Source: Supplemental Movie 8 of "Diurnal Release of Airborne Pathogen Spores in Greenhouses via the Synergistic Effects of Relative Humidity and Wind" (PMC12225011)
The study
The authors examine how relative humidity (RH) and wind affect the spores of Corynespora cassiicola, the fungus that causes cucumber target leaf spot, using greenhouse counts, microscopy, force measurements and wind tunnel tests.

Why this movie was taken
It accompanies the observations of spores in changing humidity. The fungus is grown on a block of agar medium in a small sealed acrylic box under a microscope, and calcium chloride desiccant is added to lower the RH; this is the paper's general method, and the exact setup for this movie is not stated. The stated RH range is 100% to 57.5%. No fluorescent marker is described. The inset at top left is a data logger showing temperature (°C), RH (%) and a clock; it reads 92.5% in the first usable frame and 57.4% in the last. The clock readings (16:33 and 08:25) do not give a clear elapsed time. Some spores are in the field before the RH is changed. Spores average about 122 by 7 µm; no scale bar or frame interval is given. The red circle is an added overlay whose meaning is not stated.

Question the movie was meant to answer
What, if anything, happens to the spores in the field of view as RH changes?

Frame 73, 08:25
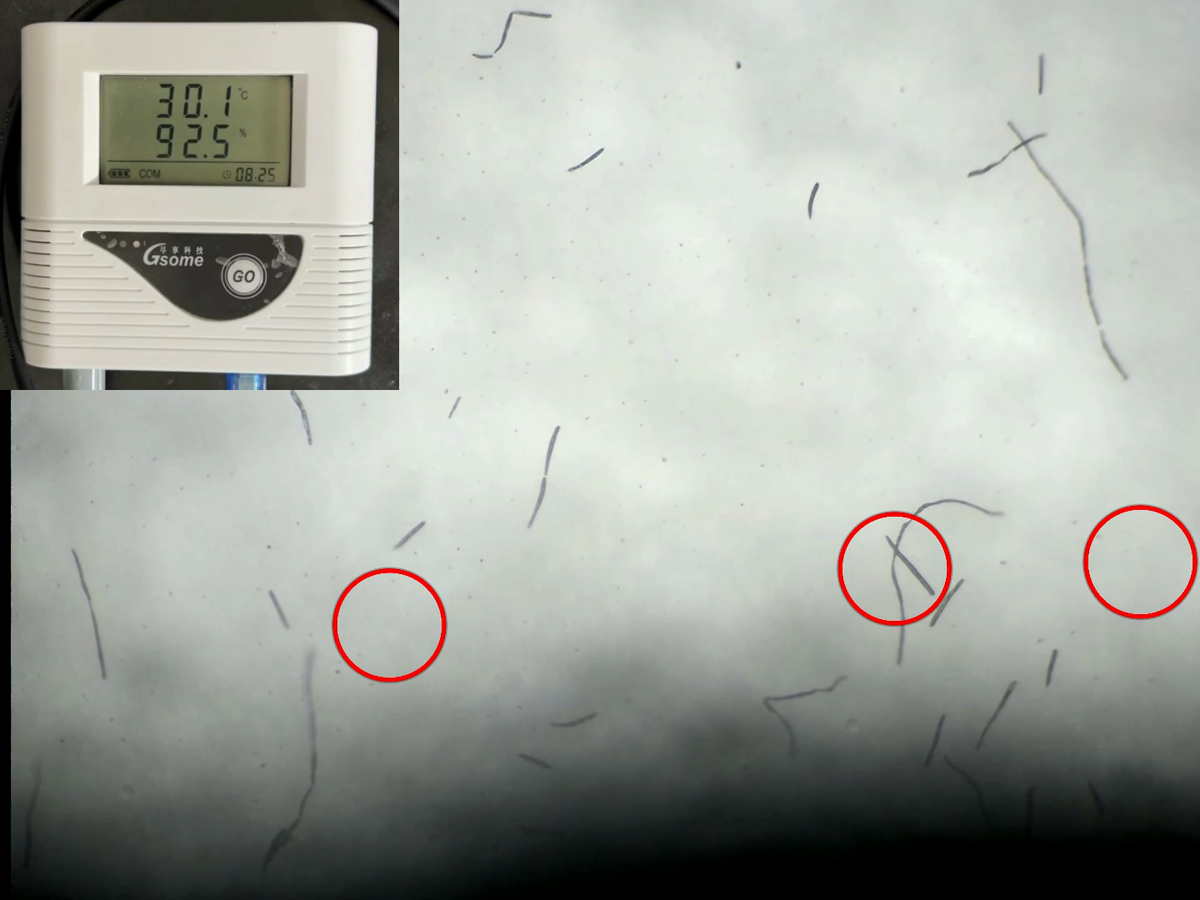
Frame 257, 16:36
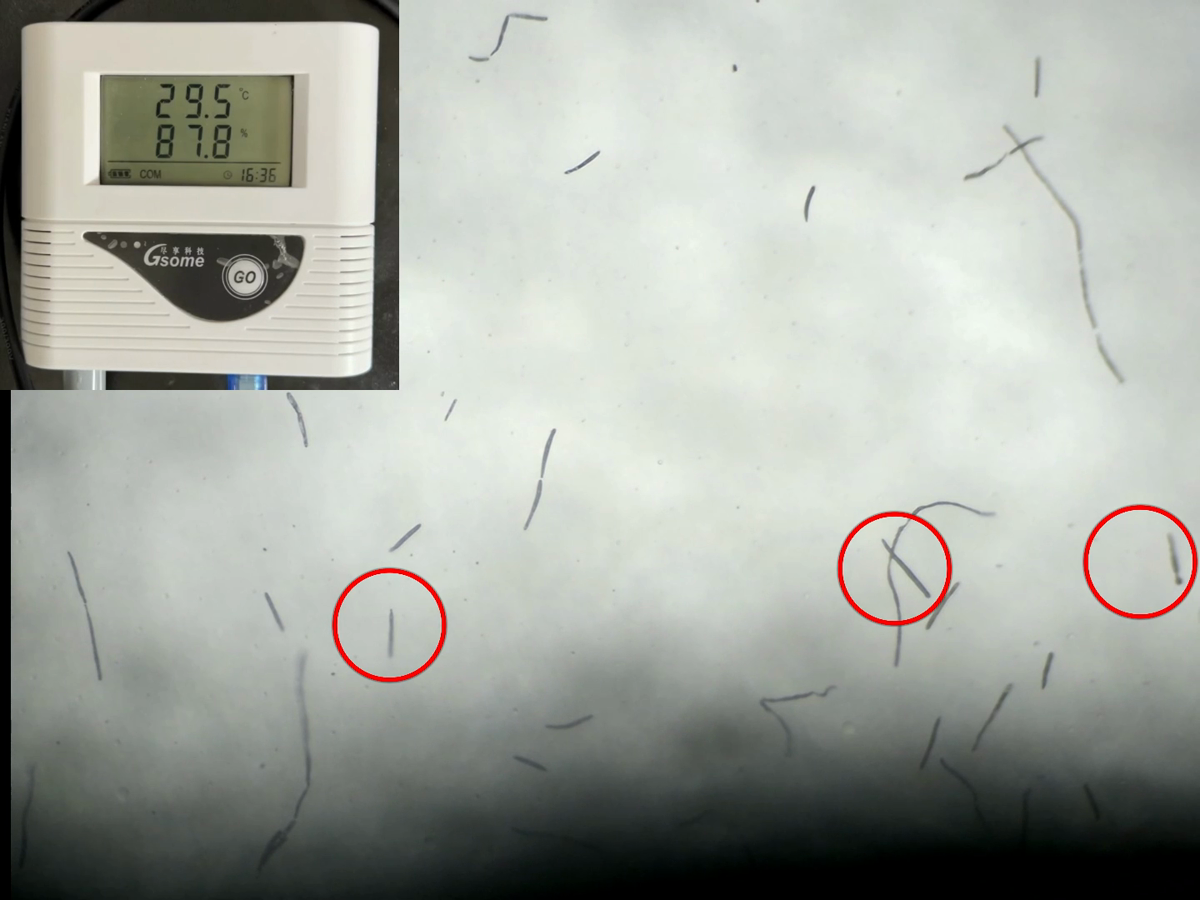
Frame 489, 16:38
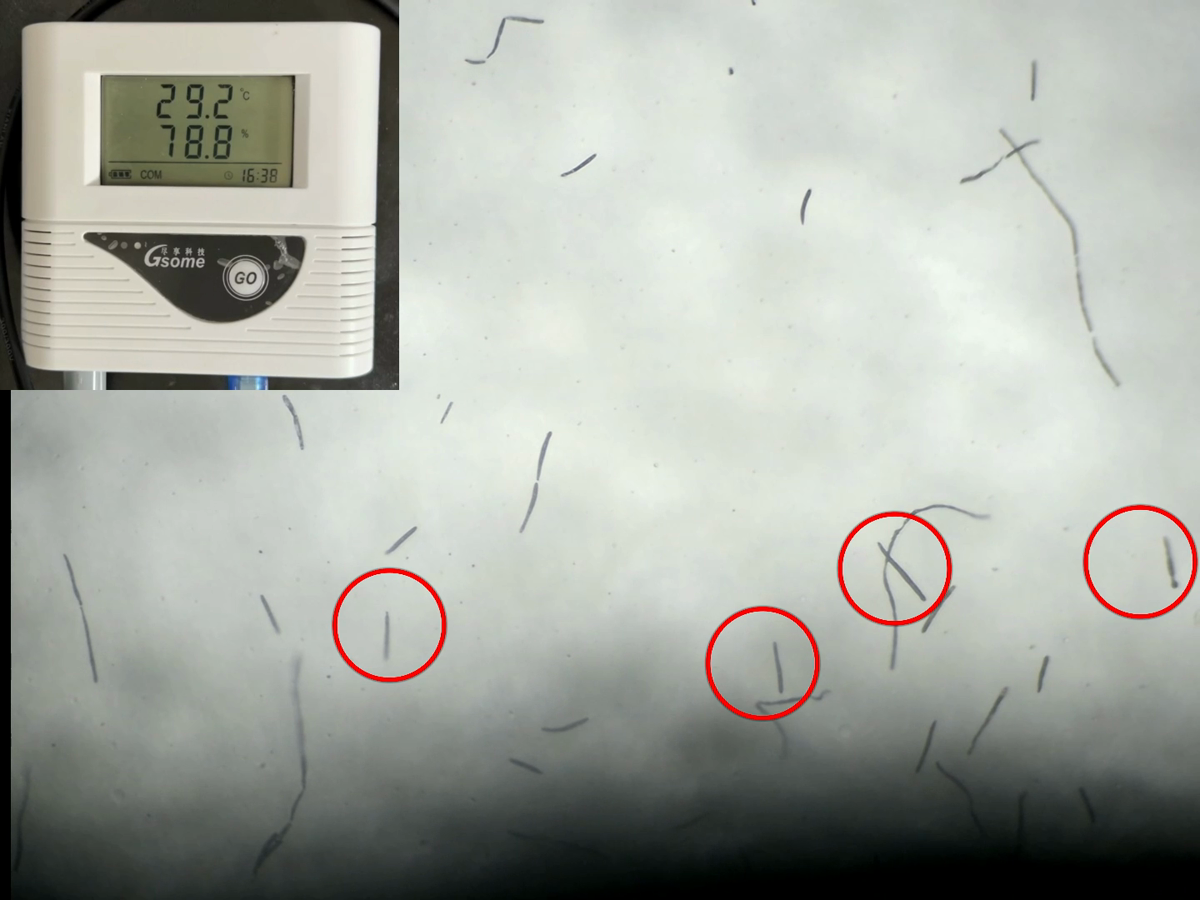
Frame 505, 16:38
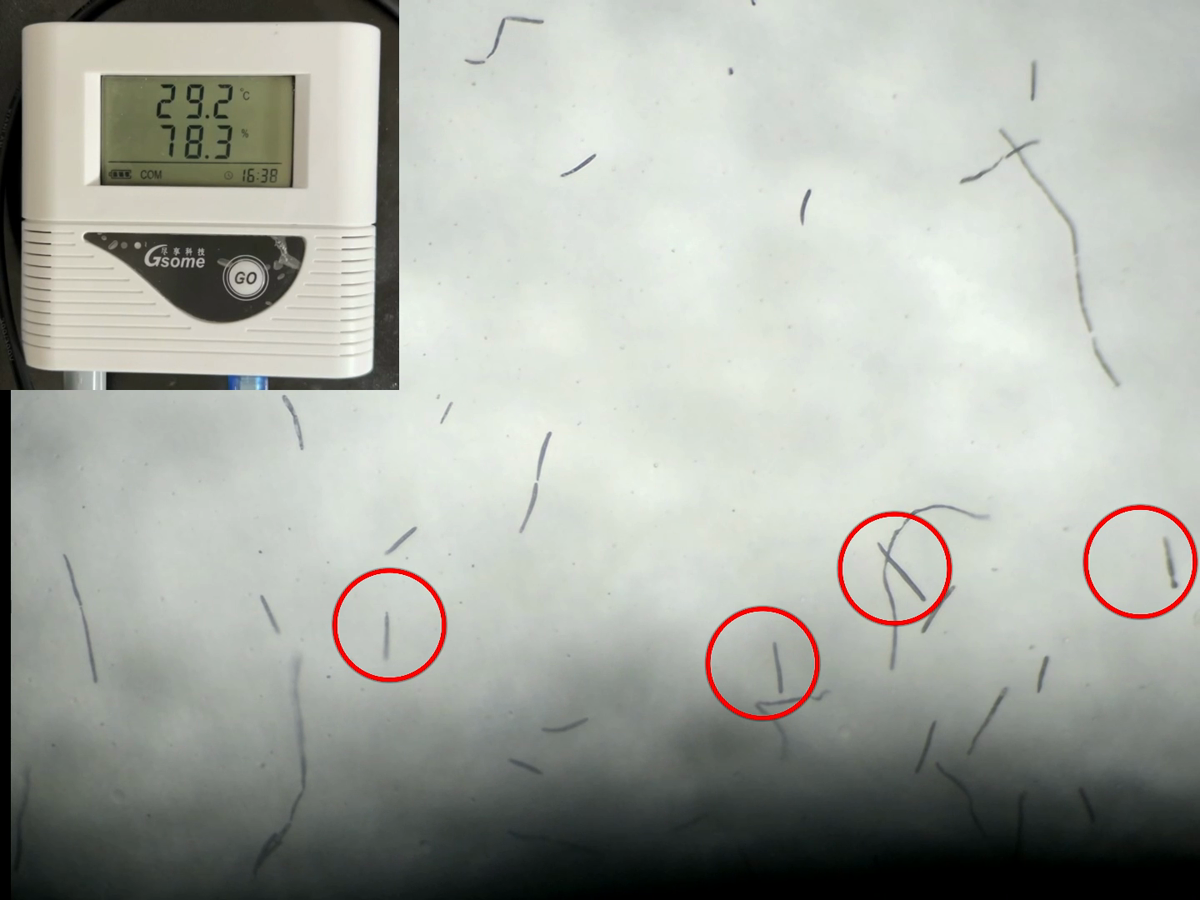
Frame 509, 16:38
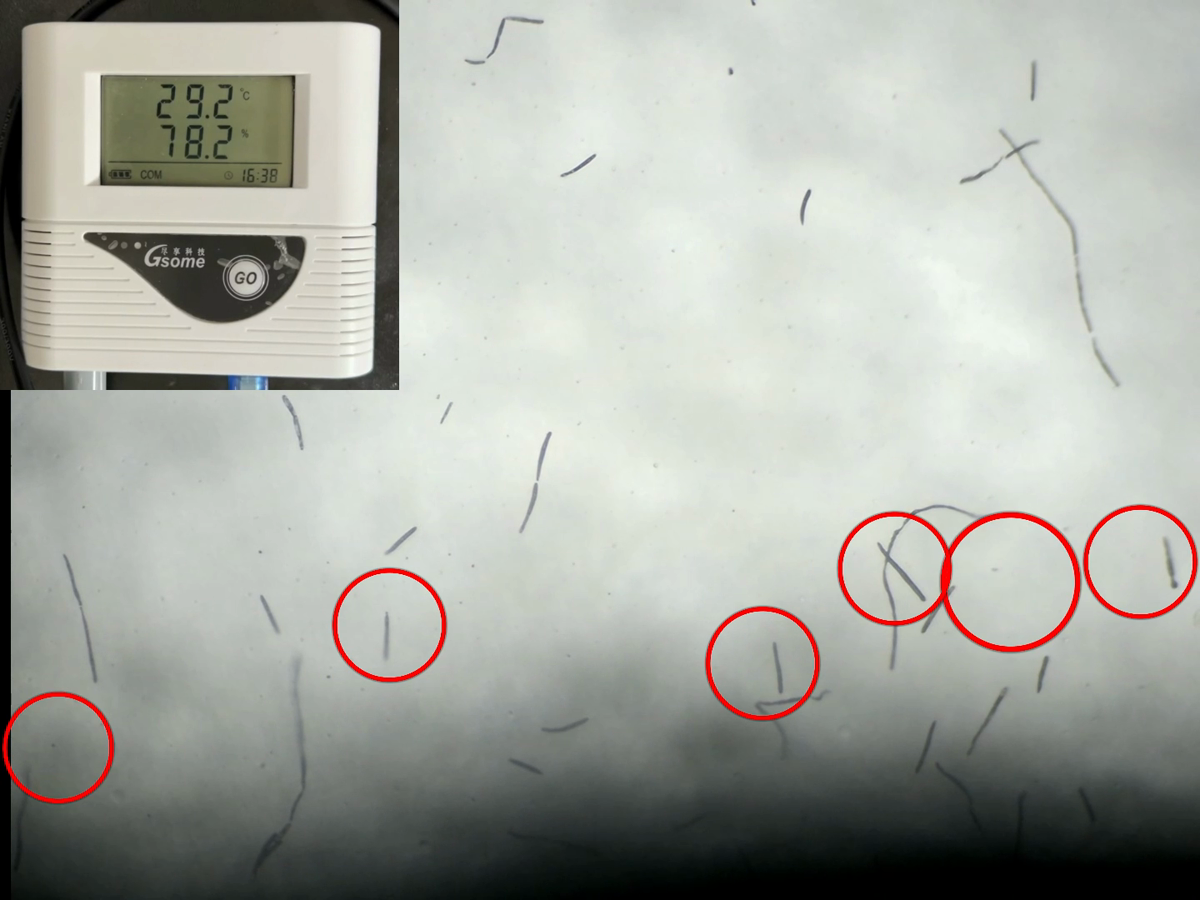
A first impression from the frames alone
Conidia land closer to the colony as the movie goes on. The sheets show the first five arrivals (beside and across the hook, at the right border, beside the V-shaped body, and the left-centre site) lying well out from the margin. The next five (far end of the margin, and the sites at or just off the dark edge) all lie nearer. The unmarked eleventh is also near the edge. The two groups hardly overlap in distance, and the notes do not mention this order. Inference: flight range may shorten as drying proceeds. Launch energy or charge could be highest when surface water first goes, the outermost or tallest conidiophores could shed first, or early air currents could have been stronger. The margin's retreat (about one conidium length) seems too small to explain the whole shift. The pattern was noticed after the fact, in few spores.

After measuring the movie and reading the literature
Later spores landed nearer the fungus, in one box
In one drying experiment, four of the five later spores came down nearer the fungal colony than all six earlier ones (the fifth did not), but the movie shows only where spores end up, so it cannot tell whether they flew less far or simply dropped from stalks that reached out less.

What is missing comes first: there is one box, no flight is visible for any of the 11 spores, and none was matched to a parent stalk. The cause of the pattern is untested.

The pattern itself is there. As this Corynespora culture dries, loose spores appear beside the colony. I corrected drift, flattened illumination and found new persistent spores without relying on the red circles. Six arrive at frames 73-533, landing 119-215 pixels from the margin; five arrive at 1233-1809, landing 6-170 pixels from it. Four of the five late spores are nearer than all six early ones. The fifth, at 1597, is farther than two early ones. Medians are 204 and 46 pixels, about 3.5 and 0.8 spore lengths. Order and distance correlate at -0.70 (p 0.016), similarly for other contours and a fixed reference. Allowing for choosing the best split, p is 0.023; dropping one spore can raise p to 0.067. A gradual decline is not shown: within the late five the trend is, non-significantly, upward.

Simple artefacts do not explain it. The margin recedes only about 45-67 pixels. A real spore's shading pasted into early frames was recovered down to 60 pixels inside the margin contour. That test is generous in near-black pixels; its only control is the earlier scan of unaltered frames, clean above y 850 between early landings but not below. Two spores emerge undated as the margin recedes and could count against the pattern.

A shortening flight is not established. The block sits on the side wall, inoculated on its side face, so stalks may overhang the viewed surface. Nine of ten measurable spores lie within 23 degrees of the image vertical, roughly perpendicular to the margin; one lies at 40 degrees. I infer that they mostly dropped from outward-pointing stalks, so distance records the parent's reach. Air flow or an electric field could also align them, and pre-existing spores were not measured for comparison. The paper places jerking at lower humidity, which does not favour stronger early launches.

Conditions also changed between episodes: the logger warms from 29.3 to 30.6 C around frames 1337-1421, and humidity drops abruptly near 1577-1617, suggesting intervention, though the near landing at 1233 precedes this.

The four other movies opened are close-ups. The source text, captions and Figures 2 and 3 do not report the pattern, and five searches found no match, though no other paper was opened. The observation is confirmed in this box; the cause is undecided and probably ordinary.

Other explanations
1) Chance plus after-the-fact choice. For: 11 spores, one box, colony mostly out of frame, p about 0.02 after scanning splits, one leave-one-out value above 0.05, opposite (not significant) trend within the late five. Against: stable to edge definition. 0.30.
2) Different handling or air currents in the two episodes. For: temperature 29.6-30.1 C early, about 29.2-29.3 in the gap, then 29.3 to 30.6 with RH briefly up to 69.2 and then down between frames 1337 and 1421; RH falls 64.1 to 57.4 between 1577 and 1617. The early image also shifts abruptly at frames 37-73. That suggests intervention (inferred); the methods add desiccant by opening the seal. Against: the near landing at 1233 precedes the second disturbance. 0.15.
3) Launch energy or charge declines with drying (the reader's). For: correct sign, and the paper says jerks release spores. Against: no trajectory or speed; the paper puts wrinkling and jerks at lower RH (75.5 to 58.2%), which does not favour stronger early throws; near-parallel resting axes. 0.10.
4) Early near-edge landings hidden in the dark margin. Against: a real spore's darkening pasted into early frames at 169, 341 and 441 was found 10/10 from 200 px outside to 60 px inside the contour. No dedicated uninjected control was run, but the a check scan used the same size and contrast limits on the unaltered frames and listed no new object above y 850 between frames 129 and 293 or between 293 and 517. Below y 850 it did list false or uncertain hits, so sensitivity claims there are not reliable. Pre-existing near-edge spores are visible at frame 13. Two spores at about (735,870) and (867,880) emerge as the margin recedes and have no datable arrival; if they landed early they would count against the pattern. So: unlikely at the late landing sites, not excluded closer in.
5) Drift or margin retreat alone. Rejected: too small, and the effect persists with a fixed reference.

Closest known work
Nearest paper opened: PMC12225011 (the source, passages). Same movie and same humidity-driven detachment; it reports rate and age effects on the number released, and wind distances. Left as new: only the order of landing distance in 11 spores of one box, cause untested.
No other paper was opened. From search listings only: PMC2612744 (basidiomycete discharge distances of 1-2 mm to <0.1 mm; active droplet mechanism, not drying conidia); PMC2528943 (fast pressure-driven launch, other fungi); PMC9785730 (time-ordered collection of conidia from powdery mildew colonies); PMC8478286 (C. cassiicola aerospores in greenhouses).
Five searches listed no report of landing distance against release order during drying. Older work on drying-driven discharge is largely outside this open collection, so absence is weak evidence.

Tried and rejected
Stage drift and margin retreat as the cause: too small. Invisible early landings at the late sites (with the unaltered-frame scan of). Reading circles as landing times: two lead the spores by about 40 frames. Reading the inset 08:25 as a time: it alternates with a clock running 16:33 to 16:51, so it is presumably the date, giving about 18 min. Lateral position as the driver: x against distance rho 0.15, p 0.65. A first orientation script returned nothing and was replaced by a check, which did not recover the unmarked eleventh spore. Control movies: wrong geometry. Steady decline: not supported within either group. Not run: a dedicated uninjected control, orientation of pre-existing spores, parent-stalk matching.

